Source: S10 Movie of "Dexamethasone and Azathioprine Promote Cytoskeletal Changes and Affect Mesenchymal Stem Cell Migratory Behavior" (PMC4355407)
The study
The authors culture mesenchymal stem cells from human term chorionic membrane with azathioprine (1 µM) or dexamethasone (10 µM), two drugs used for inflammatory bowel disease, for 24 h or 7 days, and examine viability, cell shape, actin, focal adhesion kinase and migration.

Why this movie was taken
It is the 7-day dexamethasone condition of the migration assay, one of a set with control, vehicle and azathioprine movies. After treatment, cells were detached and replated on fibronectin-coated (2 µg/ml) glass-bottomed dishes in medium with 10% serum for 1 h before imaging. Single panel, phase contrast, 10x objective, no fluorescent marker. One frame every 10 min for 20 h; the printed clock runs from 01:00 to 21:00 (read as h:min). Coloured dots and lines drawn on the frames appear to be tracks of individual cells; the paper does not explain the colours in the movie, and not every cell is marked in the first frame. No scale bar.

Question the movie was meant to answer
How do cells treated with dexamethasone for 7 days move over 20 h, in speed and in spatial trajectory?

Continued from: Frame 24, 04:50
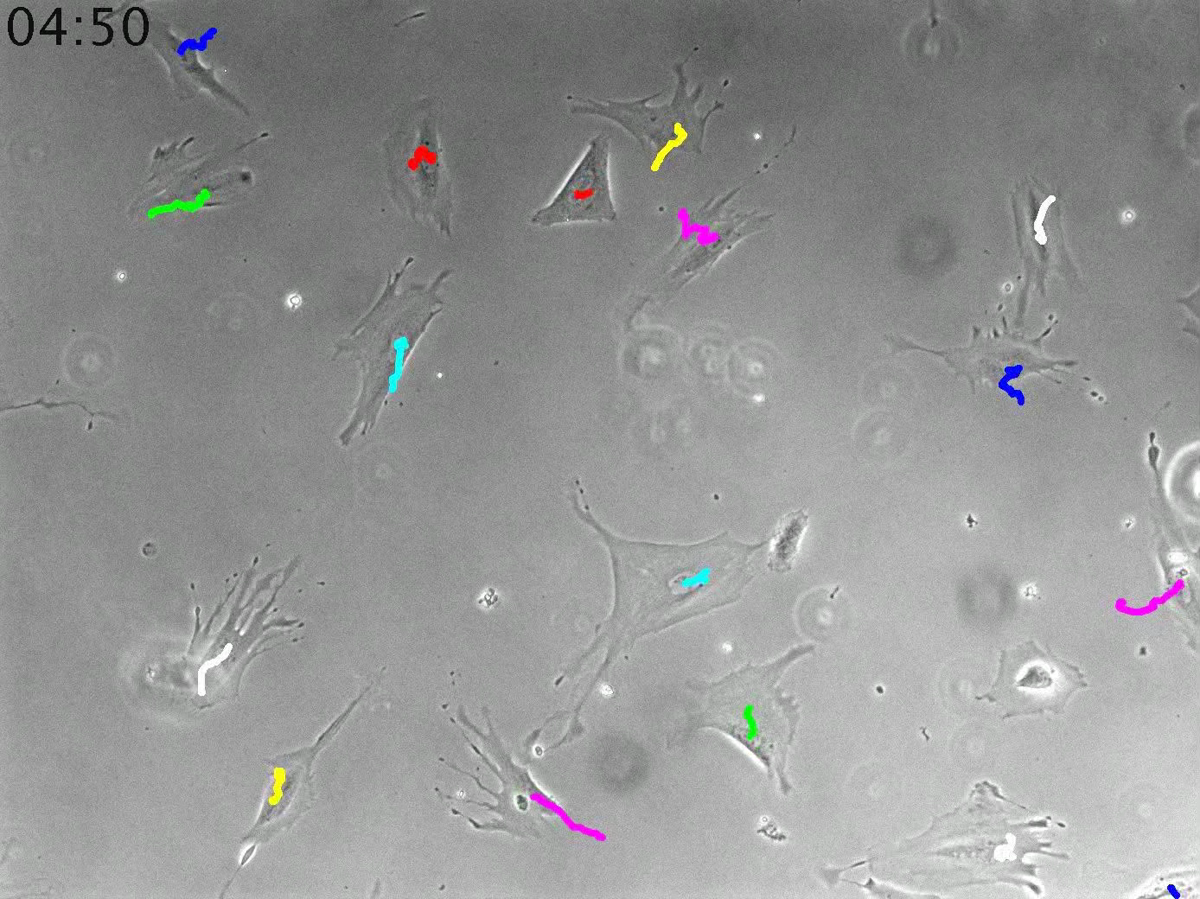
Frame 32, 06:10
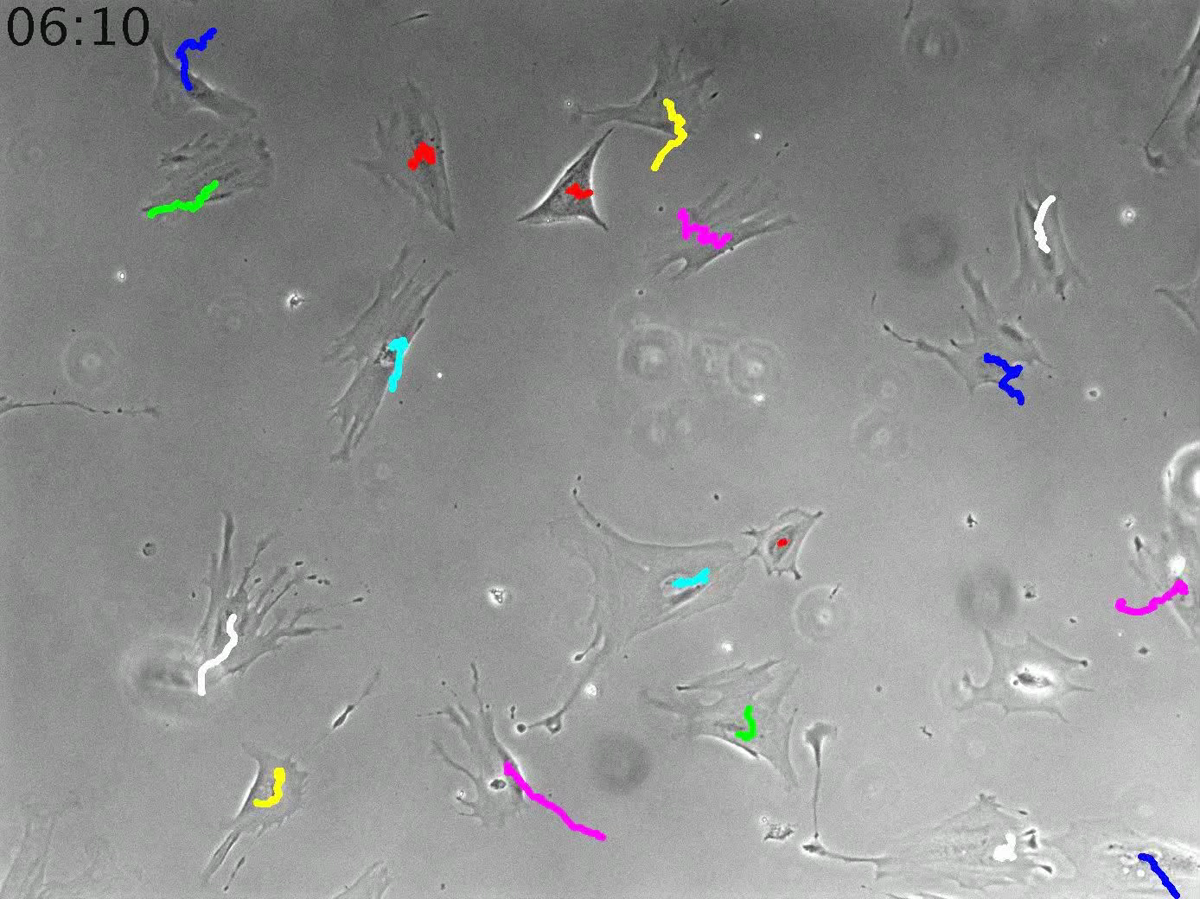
The cells now balance contraction against anchorage in different ways. The round cell beside the flat cell settles its open fate: between 05:40 and 06:00 it flattens into a small polygon with corner spikes and a visible centre, so it was a viable late spreader, not degenerating. The respread trio member draws its sides into concave, bright edges between fixed corners, probably because myosin tension has risen while its corner adhesions hold.

The lower-left yellow-tracked cell loses its upper arm, leaving a fragment, and by 06:00 its body shifts sideways, so release gives only a small step. The lower-right white-tracked cell throws out a long, kinked process while its body stays put. The bottom cell and the lower-left white-tracked cell keep advancing toward their branches, but the upper-left blue-tracked cell and a newcomer at the lower-right corner cover more ground, so travel is spreading through the population.

A granular clump appears on the fan cell at 05:20 and moves inward from its margin. It is probably surface-bound debris, perhaps carried by retrograde actin flow, although its drift alone cannot show that the cortex is flowing.

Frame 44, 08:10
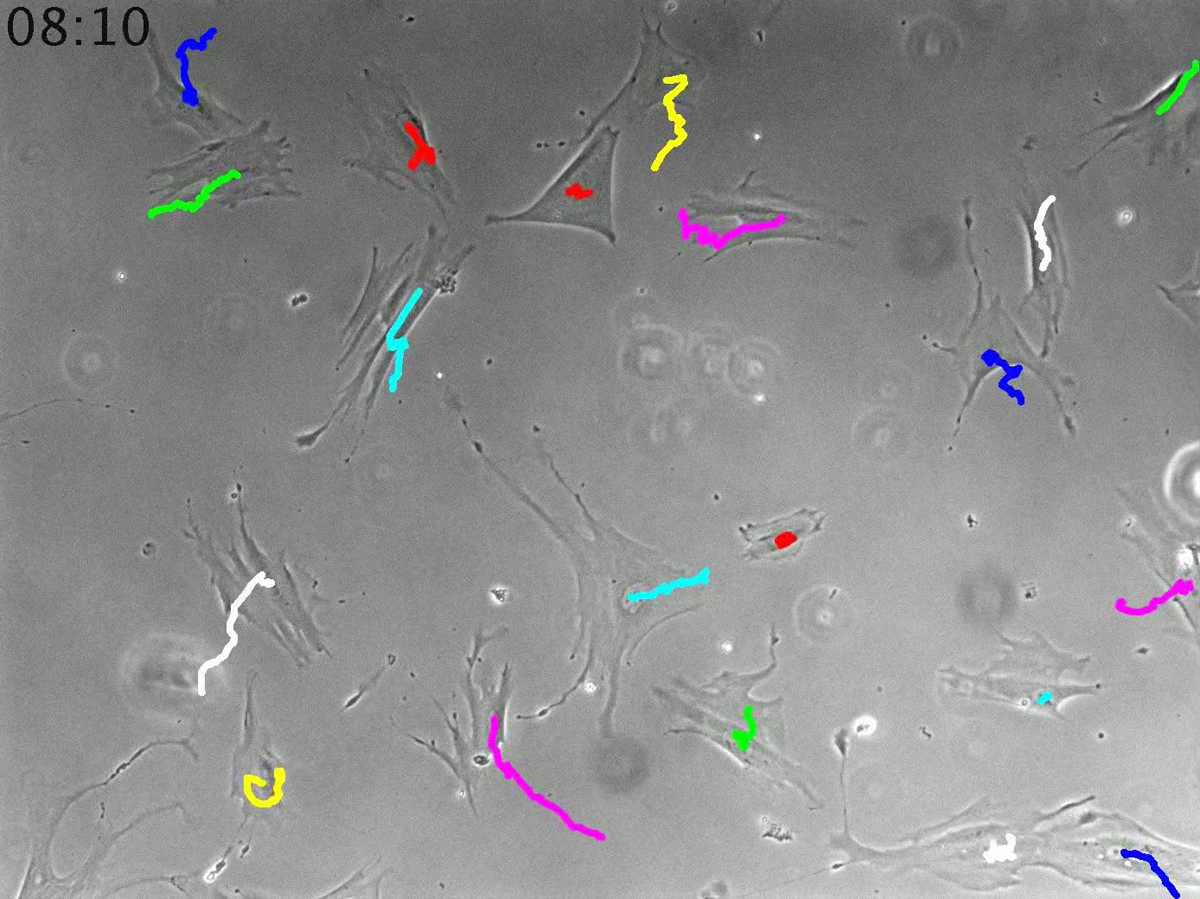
Two cells that had been held by opposing pulls now convert elongation into travel. The flat cell grows two very long processes away from its small neighbour, draws in its opposite side and shifts its body toward the processes; by 08:10 their contact is gone. Adhesion along the new arms probably outcompeted the older grip, letting myosin tension pull the body across. The neighbour shortens after briefly stretching toward the flat cell, but hardly moves.

The fan cell, nearly stationary until about 07:10, then slides along its long axis. Its clump advances with the body and ends farther out on a leading process, so my retrograde-flow reading no longer fits simply; the clump may be riding on the moving cell.

The lower trio cell narrows into a spindle and travels away from its group, while the respread triangular member widens and lengthens one corner with its centre in place. Persistence remains temporary: the lower-left white-tracked cell advances until about 06:50, then stalls as its branches realign, whereas the bottom cell pauses before stepping onward on a bent course.

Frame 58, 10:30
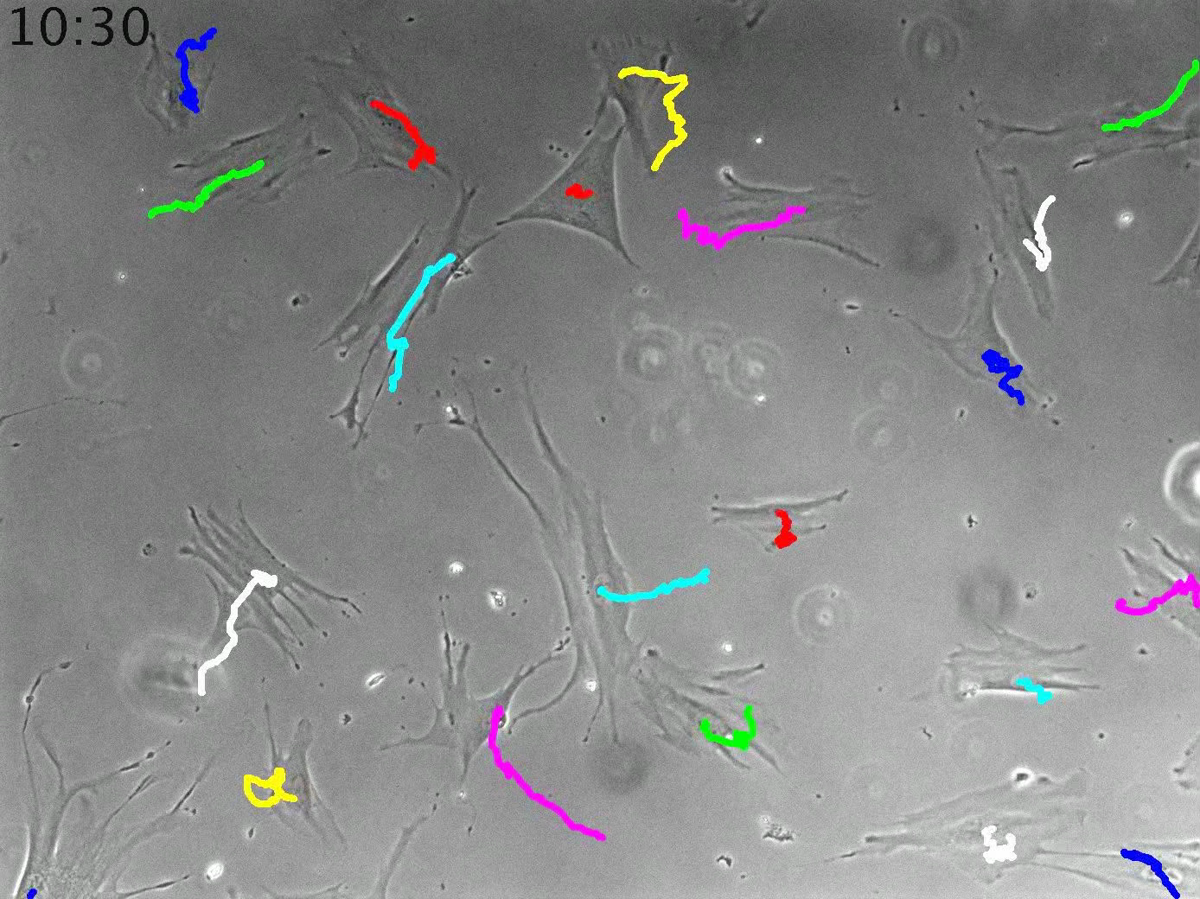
Contact now becomes part of the fan cell's path. Its leading process meets a corner of the triangular trio member at about 09:00–09:20, and the body, already slowing, then only creeps forward. Neither cell recoils, and a second process grows beside the touching one toward another neighbour. The contact may be resisting the advance, but long anchored arms behind could also slow it.

The flat cell draws in its side lamella and narrows along its two long arms, yet its body drifts sideways to them. The arms therefore probably hold the ends while tension moves the middle. Its small former neighbour, until now nearly stationary, starts to move toward its long, straight upper edge.

Direction remains temporary for most cells. The upper yellow-tracked trio cell turns sharply toward a newly spread, spiky lamella, and the late spreader below the flat cell doubles back. The formerly steady bottom cell stalls as its branches splay apart, while the green-tracked cell at upper right keeps following its leading process.

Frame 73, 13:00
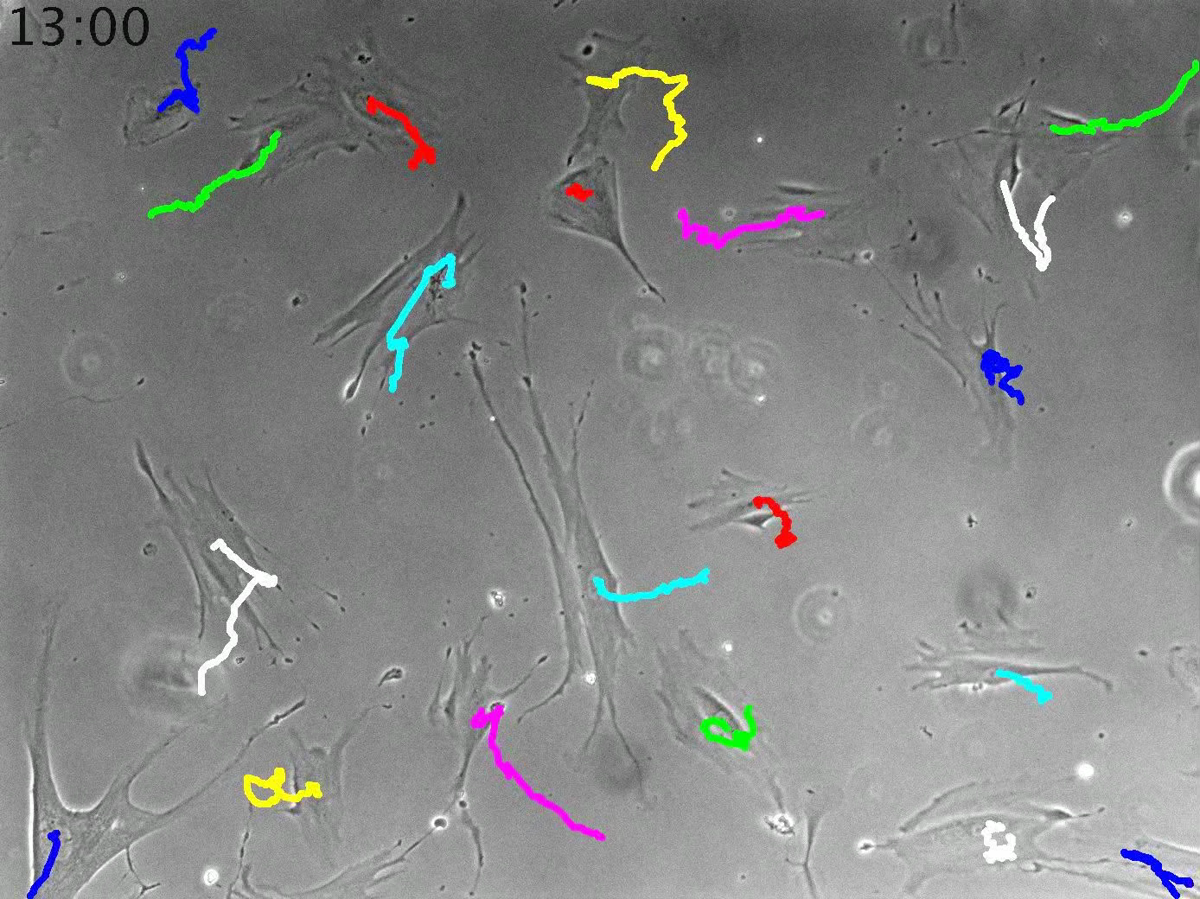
Several cells now reverse, as old leading ends let go and opposite ends become the stronger anchors. The fan cell and the triangular trio member separate between about 12:10 and 12:40: the triangle reels in its contacting corner while its centre stays fixed, and the fan cell's body backs up a little. Tension at the shared contact could explain this; after roughly three hours of touching, a rapid contact-repulsion response seems less likely.

The lower-left white-tracked cell turns back from its splayed branches between 10:30 and 11:10, leaves specks at their old tips, and by 13:00 has a long, thin process at its new front. The upper-right white-tracked cell creeps backward, then steps faster after 12:40 as its tail pulls in, probably by sudden rear release. The flat cell nearly halts between its arms, and the right-hand blue-tracked cell replaces arm after arm without travelling. The green-tracked cell at upper right still holds its course, and a large branched cell crawls in at the lower-left corner, so persistence varies widely within one treated population.

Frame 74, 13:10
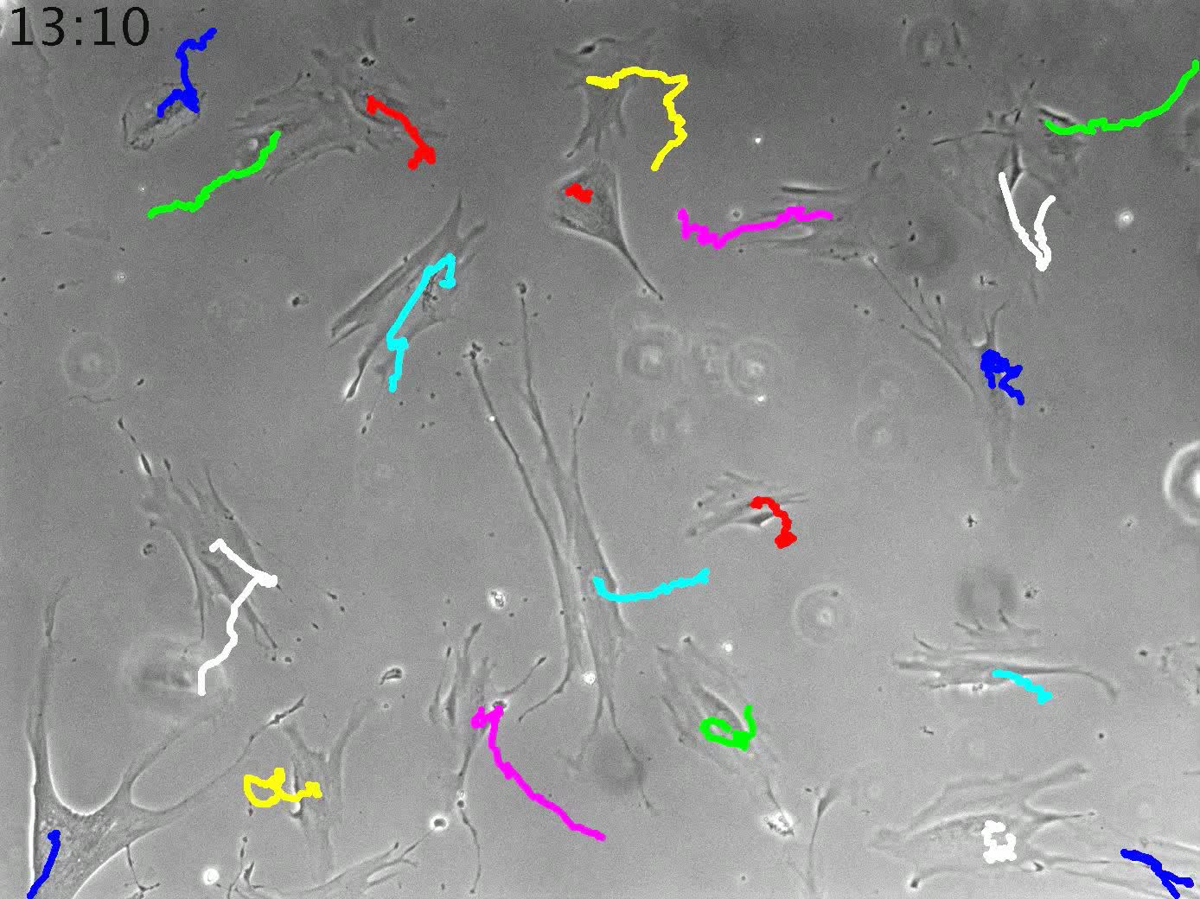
Edges remodel faster than bodies again, so ten minutes brings new grips and releases but little travel. The right-hand blue-tracked cell, which has replaced arm after arm, pushes a broad, flat process further downward while its centre holds. The lower-right white-tracked cell turns a faint upper margin into a blunt, clearly outlined process, also without moving its body. Local actin assembly probably drives both, with older adhesions resisting any net pull. The elongated cell between them extends its left end slightly, yet its track does not lengthen.

Elsewhere, grip is being lost. The lower-left white-tracked cell loses the long process it had built at its new front: the process snaps back and leaves a row of specks ahead of the cell. This is a failed anchor at the leading end rather than release of a tail, and the body does not step. The fan cell pulls in its lower-left margin and forks a process at its upper end; this might favour renewed forward movement, but its track is unchanged. Only the upper-right green- and white-tracked cells and the magenta-tracked cell near them creep onward.

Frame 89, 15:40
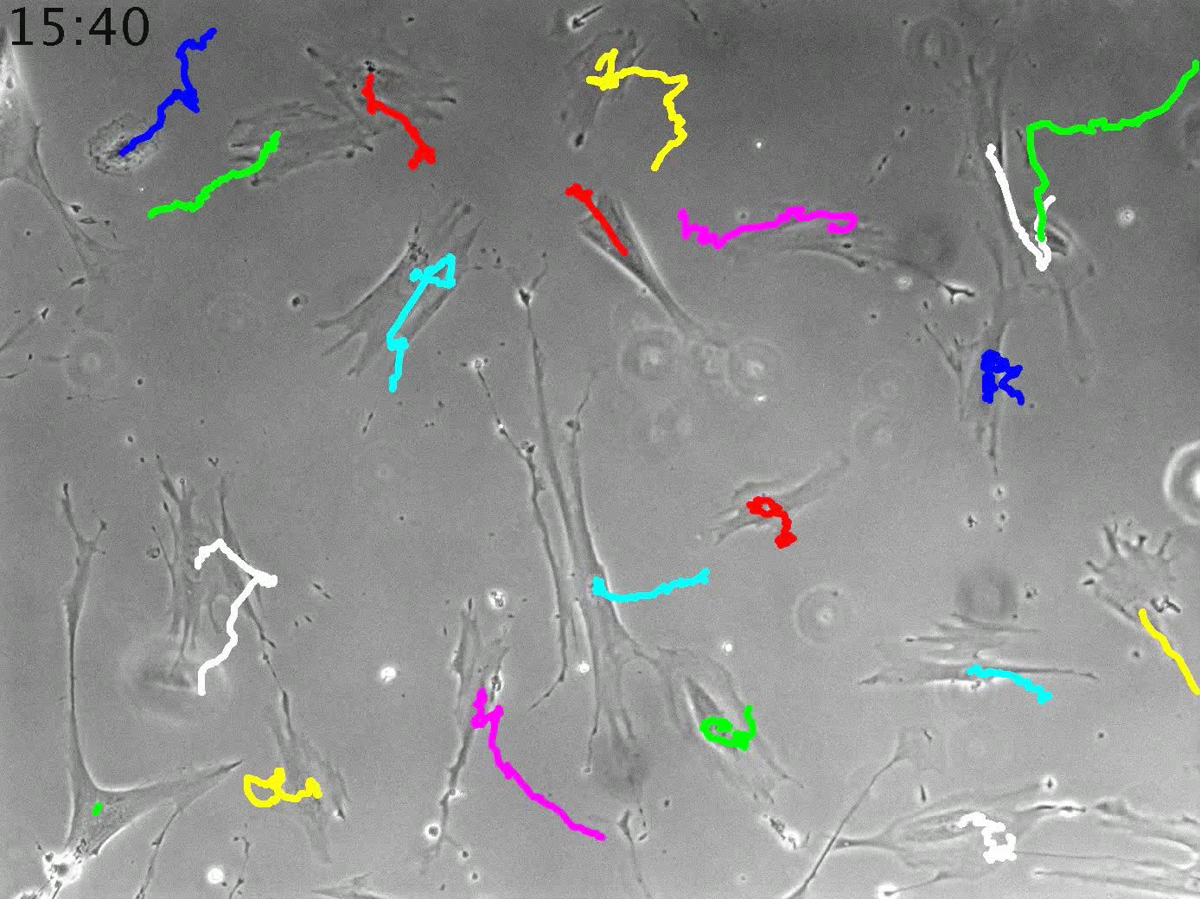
The large branched cell in the lower-left corner most likely divides. Its body draws in by 14:00 and is a phase-bright ball by 14:20, still tied to fibronectin by thin arms, as when mitotic cells disassemble most adhesions but keep retraction fibres. At 15:00 the ball bursts into blebs, as cells often do during cytokinesis, and by 15:10 two bodies lie side by side. One respreads along the old arms by 15:20, while the other is still rough and bright at 15:40. The furrow itself is not resolved, and the bright body has not yet proved that it can spread.

The triangular trio member at last breaks its anchorage: its wide end narrows and its body slides steadily along its long corner process, so that arm has become a working front. The upper-right green-tracked cell ends its persistent run with a sharp turn at about 14:00, then slides along the flank of its white-tracked neighbour, which creeps the opposite way; contact guidance is possible. The magenta-tracked cell near them starts to back up by 14:40. The right-hand blue-tracked cell loses its broad lower process, leaving specks, and stays put. A newcomer from the right advances behind a spiky fan.

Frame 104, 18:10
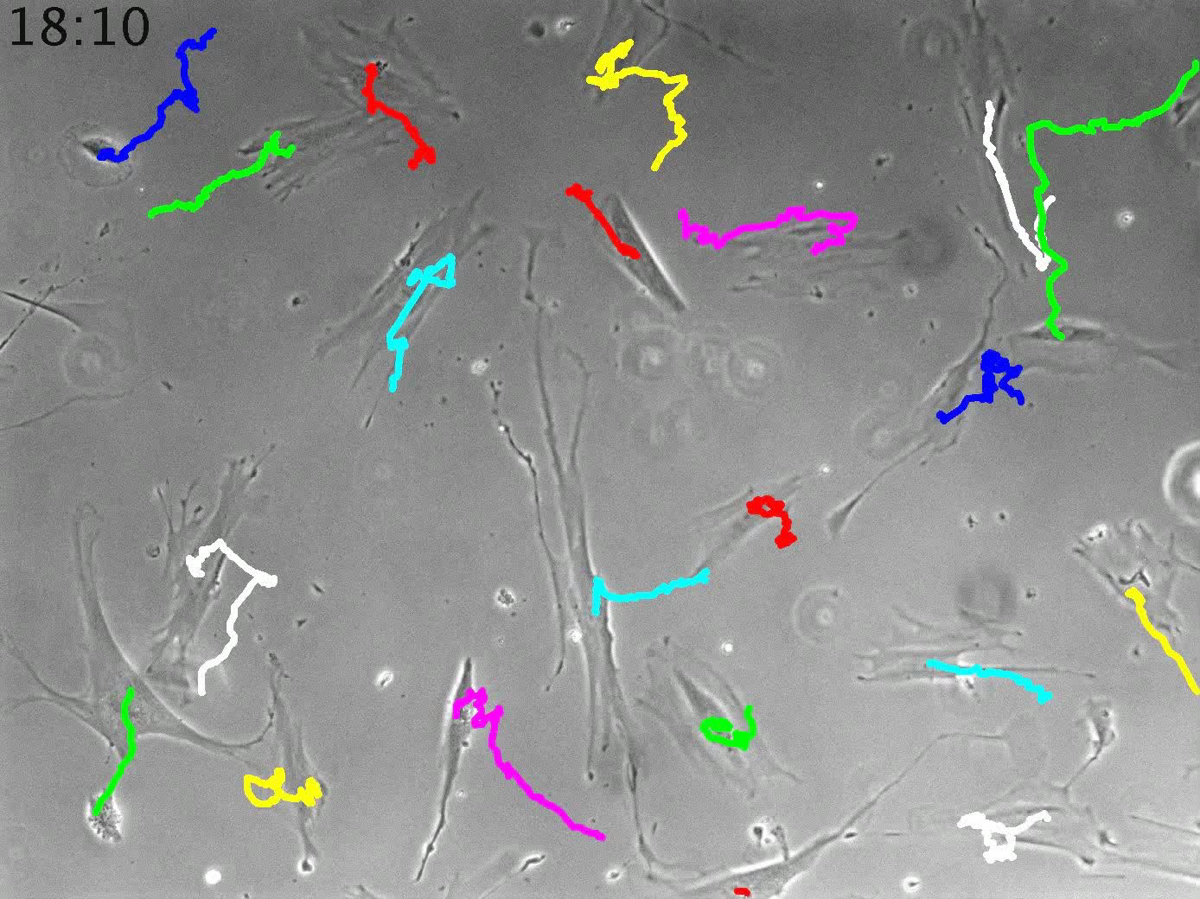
After hours of replacing arms without travelling, the right-hand blue-tracked cell finally breaks the stalemate. A process grows on the side away from the green-tracked neighbour, the body steps toward it mostly between 16:20 and 17:30, and by 18:10 the cell is a long spindle trailing a thin tail. One front now probably out-anchors the others, with rear adhesions slowing further advance.

The green- and white-tracked cells at upper right have passed each other and keep moving apart, so any contact guidance was brief. The green-tracked cell ends up stretched across its direction of travel. The nearby magenta-tracked cell, already backing up, loses its dark-tipped leading process by about 16:20 and continues its retreat; release of that end therefore followed the reversal rather than starting it.

In the lower-left corner, the respread cell crawls away on long arms, among the fastest movements in the field, with a thin strand from its rear still pointing toward its bright companion at 17:00. The companion loses its halo and settles into a small, granular, angular body. Late attachment of a second daughter or degeneration could both look like this.

The triangular trio member draws in its long front process, becoming a compact spindle that nearly halts.

